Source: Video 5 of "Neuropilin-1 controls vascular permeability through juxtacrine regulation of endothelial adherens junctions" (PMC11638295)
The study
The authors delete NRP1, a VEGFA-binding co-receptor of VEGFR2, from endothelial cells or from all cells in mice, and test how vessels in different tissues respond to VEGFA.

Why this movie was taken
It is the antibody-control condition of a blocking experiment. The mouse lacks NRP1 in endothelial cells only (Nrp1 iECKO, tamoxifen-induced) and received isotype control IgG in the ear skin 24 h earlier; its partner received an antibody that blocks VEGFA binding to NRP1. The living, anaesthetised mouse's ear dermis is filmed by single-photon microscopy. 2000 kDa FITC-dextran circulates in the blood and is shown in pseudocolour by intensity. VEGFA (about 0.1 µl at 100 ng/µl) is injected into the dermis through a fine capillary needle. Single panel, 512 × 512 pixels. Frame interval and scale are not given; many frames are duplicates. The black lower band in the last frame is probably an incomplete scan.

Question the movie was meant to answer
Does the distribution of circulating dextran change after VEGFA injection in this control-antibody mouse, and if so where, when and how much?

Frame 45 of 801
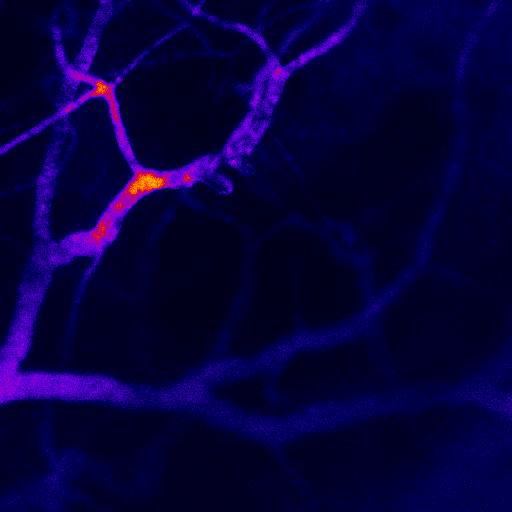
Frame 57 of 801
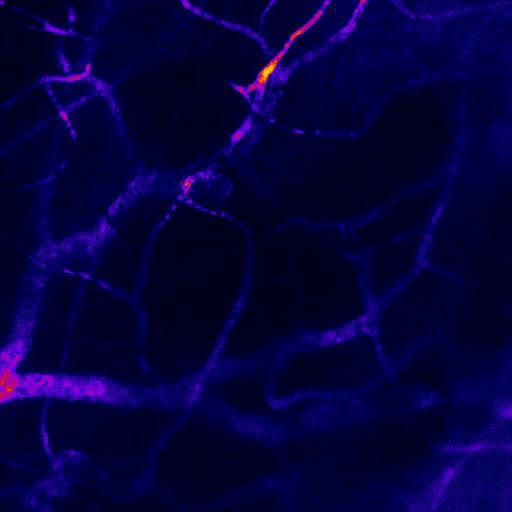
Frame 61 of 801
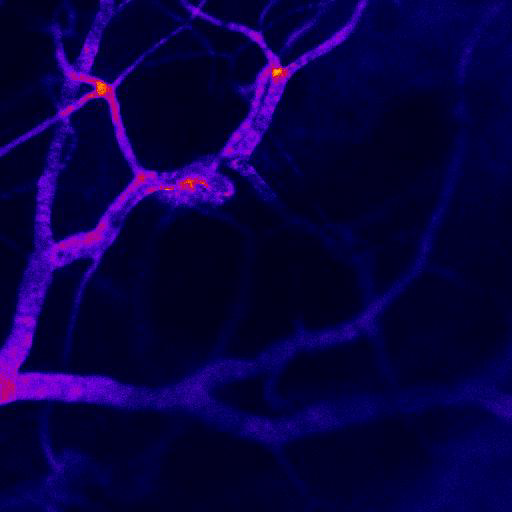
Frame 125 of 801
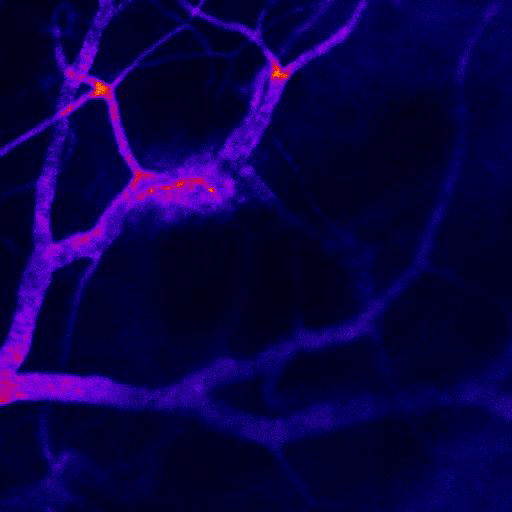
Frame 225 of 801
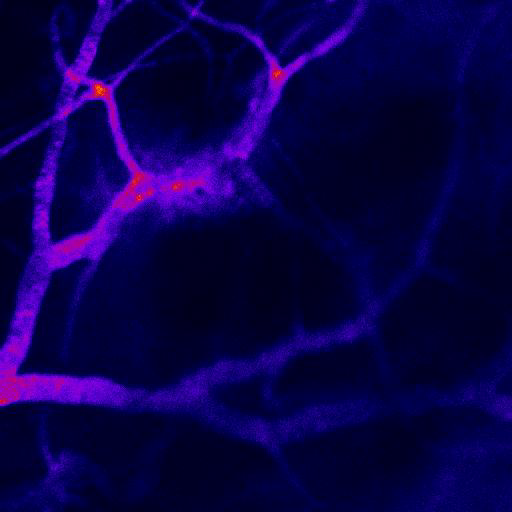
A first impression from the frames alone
Leak fills and empties in sequence, and each compartment has its own time course. Seen: haze first fills the flank facing the lower venules (frames 61-125). The opposite flank follows, then a separate plume toward the trunk, which is still growing at frames 252-317 while the first flank already fades. By frame 799 the first flank is nearly clear but the trunk-side plume remains. Established: VEGFA-induced leakage in skin occurs at discrete venular and capillary sites that later close. Inference: separate endothelial exit sites may open and close at different times as VEGFA spreads along the venule. Alternatively, one site feeds compartments with different matrix resistance and clearance. One exponential bleaching process does not explain both the order and the unequal losses. It matters because a single leakage value for the whole field would mix several events in an endothelium lacking NRP1.

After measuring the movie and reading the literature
Dye around one leaky venule peaks in sequence
After VEGFA, dye leaking from one skin venule in one mouse filled and left three neighbouring areas at different times, partly because it spread outward and probably also because of a later leak on one side.

The question is whether dextran leaking from a VEGFA-stimulated skin venule fills and leaves its surroundings in sequence, and whether that means separate openings in the vessel wall. All of this is one venule in one movie, and no depth or endothelial data exist to settle the second part.

The sequence is real in three of three named areas. The flank facing the lower venules peaks about frame 111, the opposite flank about frame 343 and the trunk-side plume about frame 319. Between frames 241 and 317 the plume rises by half while the first flank falls. Late background and capillary signal are flat, so uniform bleaching is not the whole cause. Compared at equal time after each pixel's peak, later-filling tissue still keeps more. The plume is static, unlike flowing blood, so it lies outside the vessels.

Part of the order is distance. The plume's first faint signal appears at frames 129-213 and moves outward from the junction. It follows nearly the same distance-time relation as the tissue below the stem, although the upper flank lags.

A later extra supply on the trunk side is probable, about 55%. From frame 235 to 247 the tissue at the junction's west wall brightens from 42 to 57 while vessels and both flanks stay level. The rise then reaches points farther out progressively later, with half-times from frame 241 to 295. Diffusion models with a single source fit poorly, R2 0.07 or 0.28 against 0.62 for two.

Several results speak against a sharp second opening. A source placed in the plume tissue fits as well as one at the junction wall. The fitted input grows gradually. The plume's faster gain is mostly proportional to its brightness. A refocus at frames 227-233 comes just before the step. Uneven tissue fed by one leak therefore remains a serious rival.

Filling and peaking in sequence also occur in all five other movies opened, one of them very faint, and including two Cre-negative controls, so nothing ties this to loss of NRP1. The unequal fading did not repeat at a fixed delay after peak in those five, and the second burst was not tested there.

The source paper shows this movie as two stills and counts leakage sites. The nearest opened work, PMC6048163, used the same assay and found sites that leak for 6-12 minutes, reading the local maximum as closure. This is a new case of a known kind: near a leaking venule, that maximum may also reflect dye arriving from a neighbour.

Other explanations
(a) One exit zone, with tissue differing in available volume, resistance and clearance. FOR: continuous front, similar distance-onset relation in two compartments, gradual fitted input, relative slope little changed, plume-tissue source fits as well. AGAINST: the wall step with level neighbours and poor one-source fits, though these assume uniform tissue. About 28%.

(b) Focal-plane change exposing deeper dextran. FOR: refocus at frames 227-233 right before the step; core brightened too; no z-stack. AGAINST: vessels recovered by frame 235 while the wall rose to 247; outward lag of the half-times; level survived the second refocus. About 15% as main cause; some contribution to the step is likely.

(c) Uniform bleaching as sole cause of the sequence: excluded, since one area rises while another falls. Bleaching of static dextran itself is unmeasured, because flowing blood is replenished.

(d) Widening of the junction lumen: static plume and unmoved lumen edge speak against it. About 2%.

(e) Loss of endothelial NRP1 as cause of the asynchrony: not supported; both Cre-negative control movies opened also peak in sequence (rho 0.68, 0.70).

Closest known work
PMC6048163 (Honkura 2018; opened): same ear-dermis VEGFA assay. Kymographs outside leak points give a lag of about 2 min and leakage lasting 6-12 min, about 6 min for 2000 kDa dextran in venules; the fluorescence maximum is read as closure. Same: discrete sites, with rise and maximum. Differs: sites are averaged and lag called reproducible; the passages read describe neither sequential opening along one venule nor outward spread delaying the local peak. What is left as new is that single-venule sequence, and a possible late trunk-side supply.
PMC11638295 (source; opened): counts sites and plots pooled extravasation.
PMC4814575, PMC9348850, PMC12915272, PMC5976979: search openings only, not opened.

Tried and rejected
Uniform bleaching as sole cause. Drift: residual under 0.4 px near the junction. Saturation: none. Independent early onsets: fronts are continuous. First diffusion fit: grid edge and negative one-source R2, discarded. Junction-specific placement of the second source: not supported over plume tissue. Doubling of plume gain as proof of a new source: withdrawn, mostly proportional to level. Place-dependent fading in other movies: did not survive the fixed-delay test. Lower-flank late exponential: failed. NRP1-specific asynchrony: control movies also peak in sequence.

